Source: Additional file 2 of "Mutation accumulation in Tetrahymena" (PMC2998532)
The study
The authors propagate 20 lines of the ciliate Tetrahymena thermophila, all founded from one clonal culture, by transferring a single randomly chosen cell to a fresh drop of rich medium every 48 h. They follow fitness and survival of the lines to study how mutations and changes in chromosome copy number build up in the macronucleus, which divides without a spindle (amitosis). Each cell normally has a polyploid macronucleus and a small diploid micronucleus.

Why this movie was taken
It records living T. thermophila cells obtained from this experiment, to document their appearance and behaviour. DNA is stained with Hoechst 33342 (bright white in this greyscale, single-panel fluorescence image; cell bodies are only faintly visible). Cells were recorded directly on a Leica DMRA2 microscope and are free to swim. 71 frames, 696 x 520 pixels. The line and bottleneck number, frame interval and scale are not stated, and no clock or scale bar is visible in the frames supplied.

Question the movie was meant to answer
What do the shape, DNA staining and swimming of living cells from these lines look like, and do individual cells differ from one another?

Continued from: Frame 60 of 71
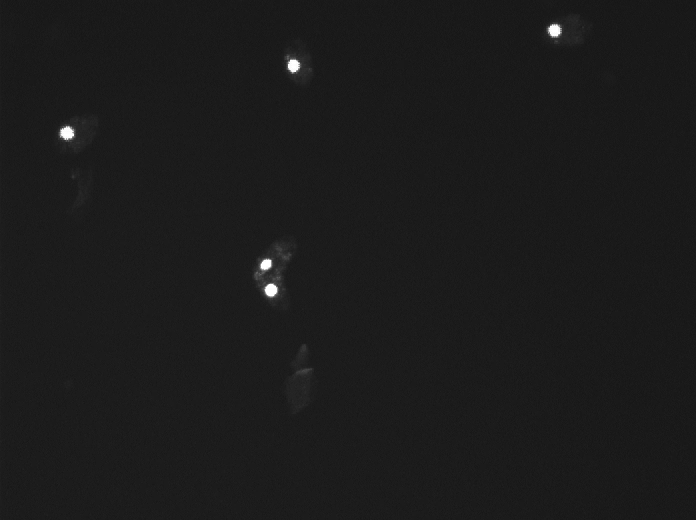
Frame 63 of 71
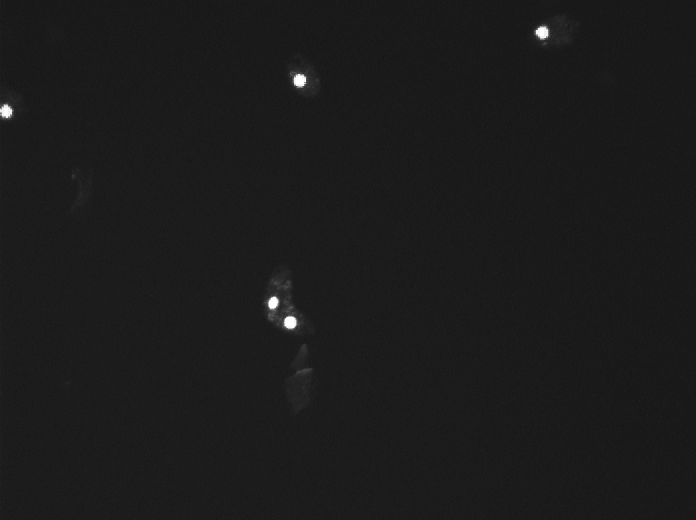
The cell at the left now completes its avoiding reaction. After the earlier backing, it spends two steps swinging its body roughly 135° around an almost stationary macronucleus, then darts off by over a body length and is leaving by the edge it came from. It arrived with its macronucleus trailing, and the nucleus trails again when the body points outward, so the same end probably leads and its cilia have returned to a forward beat. Backing, pivoting and running have thus appeared in sequence in several cells, though calcium control remains inferred.

The crescent cell meets its own test without a visible response so far. It advances about half its length and turns some 30° at its usual pace, with unchanged macronuclear spacing and no furrow, even as its faint leading tip comes very close to the second dim body. Contact isn't resolved, so an inability to reverse is unproven. The two upper cells glide slowly onward.

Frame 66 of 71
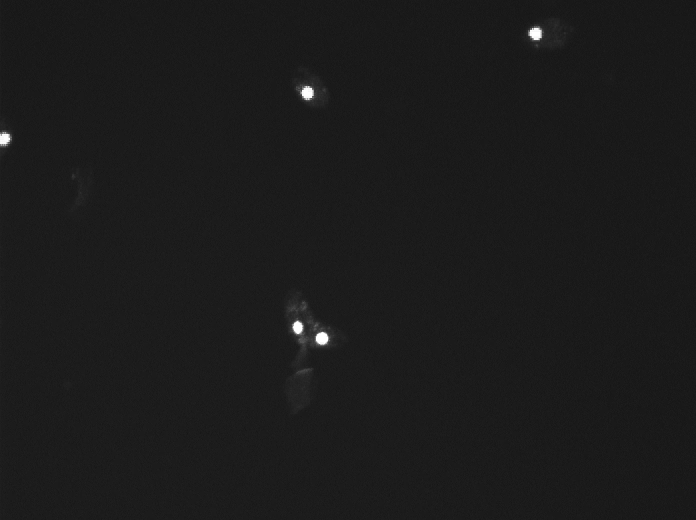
The crescent cell passes the second dim body without an avoiding reaction: no backing, no pause, no swing onto a new heading. It advances just under half its length and turns about 25° toward its concave side, close to its usual pace. The test proves weak, though. The leading tip goes by beside the body, and the convex flank then overlaps its pointed end without visibly displacing it. The two may lie at different depths, and a ciliate's mechanical trigger for reversal is known to be strongest at the anterior end, so a side brush might not evoke one.

The trailing arm and both macronuclei rotate together at unchanged spacing, so the bend seems not to yield. The sharper elbow comes partly from that overlap, and I see no furrow.

The upper two cells glide on, the right one more slowly. The cell at the left edge leaves, then a macronucleus reappears there and shifts rapidly along the edge, perhaps the same cell turning just outside, but I cannot trace its identity.

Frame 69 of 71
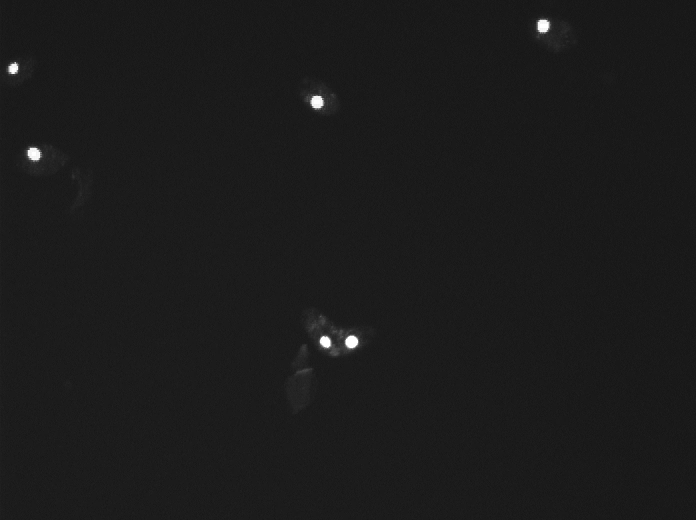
The crescent cell swims clear of the second dim body without breaking its circle. It advances just under half its length and turns about 25° toward its concave side, much as before, and with the overlap gone its elbow looks rounded again. The dim body's pointed end lies exactly where it was, so the two probably passed at different depths or the remnant sticks to the glass; the cell's reversal ability remains untested. Macronuclear spacing is unchanged and cytoplasm still joins the two, with no furrow.

The edge cell swings its body inward, then swims in at about a quarter to half a body length per step, macronucleus trailing, and its front nears the other dim body, where an earlier arrival reversed. Another cell enters above it.

The upper-right cell halts its inward glide: its macronucleus shifts slightly back and its body swings about 30°. This is probably a slow turn, too small to call an avoiding reaction.

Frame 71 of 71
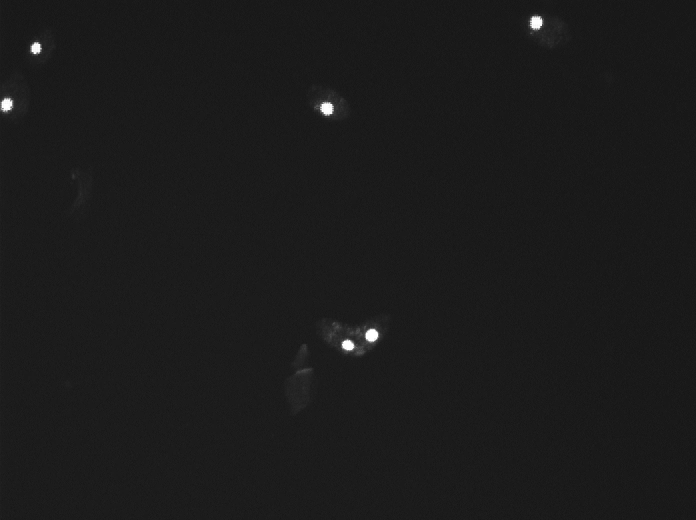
A second cell turns away beside the left dim body. The edge cell stops there and swings nearly 120° in one step around an almost stationary macronucleus, then darts off outward by over a body length, macronucleus still trailing. Turns by two arrivals in one spot modestly favour touch as a trigger. However, I see no clear backing or resolved contact, and both arrivals could be the same cell.

The crescent cell ends as it began. It advances about a third of its length and turns just over 20°, bringing my estimates to two circles in one sense. The paired macronuclei keep their spacing, and no furrow has formed in 71 frames. Persistent circling and fixed shape fit a cell with disturbed fission, though the unknown duration leaves slow division possible. The movie shows differences between individuals, but cannot show that mutation or copy-number imbalance caused them.

The upper-right cell resumes creeping, macronucleus leading, so its halt was brief.

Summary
Tetrahymena swims by coordinated ciliary beating and keeps most working genes in a polyploid macronucleus divided by amitosis. The single-nucleus cells switch between runs, slow glides and turns. One runs from about frame 8, pivots by frame 23, backs up and swings round over frames 35–39, and in frames 48–50 backs up by two-thirds of its length before leaving on a new heading; others back and turn over frames 23–34. In ciliates, such avoiding reactions follow calcium entry that briefly reverses the ciliary beat, though calcium is not measured here.

A larger crescent cell with two macronuclei instead circles toward its concave side at about 10° per frame. Its nuclear axis points almost the same way in frames 1 and 71, after two full turns. Nuclear spacing stays fixed and no furrow forms, so the body behaves as one stiff unit, and its shape probably gives lopsided thrust. It passes a dim, motionless body in frames 63–69 without reacting. Real time is unknown.

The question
The movie answers partly. Individuals clearly differ: most are oval with one compact macronucleus, whereas the crescent cell is larger, bent and has two (frames 1, 11, 26, 56, 71). The single-nucleus cells also vary, with macronuclear outlines differing about twofold in area, perhaps from cell-cycle stage or unequal amitosis. Swimming differs too: the crescent circles continuously, while others run, glide or turn (frames 19–39, 56–71). Speed alone is a poor measure of individuality, because single cells change pace.

Hoechst shows nuclear number and position, but saturated nuclei prevent DNA comparison. Micronuclei are at best hinted at: the upper-right cell keeps a small dim spot beside its macronucleus (frames 24–71). With no line identity, control or timescale, the movie cannot say how common the crescent form is, or whether mutation, copy-number imbalance, failed fission or slow division produced it.

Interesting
1. None of the cells followed through long runs or turns visibly rolls: each macronucleus stays on one flank, although T. thermophila rolls in open fluid and some cells lose the helical path only after hitting glass (PMC8531007). Nearby glass probably lets lopsided thrust build up as curvature, most tightly and persistently in the bent crescent cell. I am confident of the circling, moderately of the cause. Track bent and normal cells in deep chambers, with ciliary rows labelled.

2. The crescent's macronuclei are shifted toward its leading end, and the trailing one covers about four-fifths of the leading one's area throughout. Normally amitosis accompanies cytokinesis, and in some division mutants fission arrests after the macronucleus has divided, leaving odd-shaped cells (PMC10565251). Unequal amitosis and failed fission would fit. The position is clear; the size difference is uncertain because we always see one face and the signal saturates. Measure DNA by unsaturated z-stacks, label the cortex and micronuclei, and follow isolated cells through division.

3. Two arrivals, possibly the same cell, turn away beside the left dim body (frames 60–63, 69–71). Touch could trigger this, but confidence is low: contact is unresolved and cells also turn in open fluid. Use touch with calcium imaging under dim light, including the crescent cell.

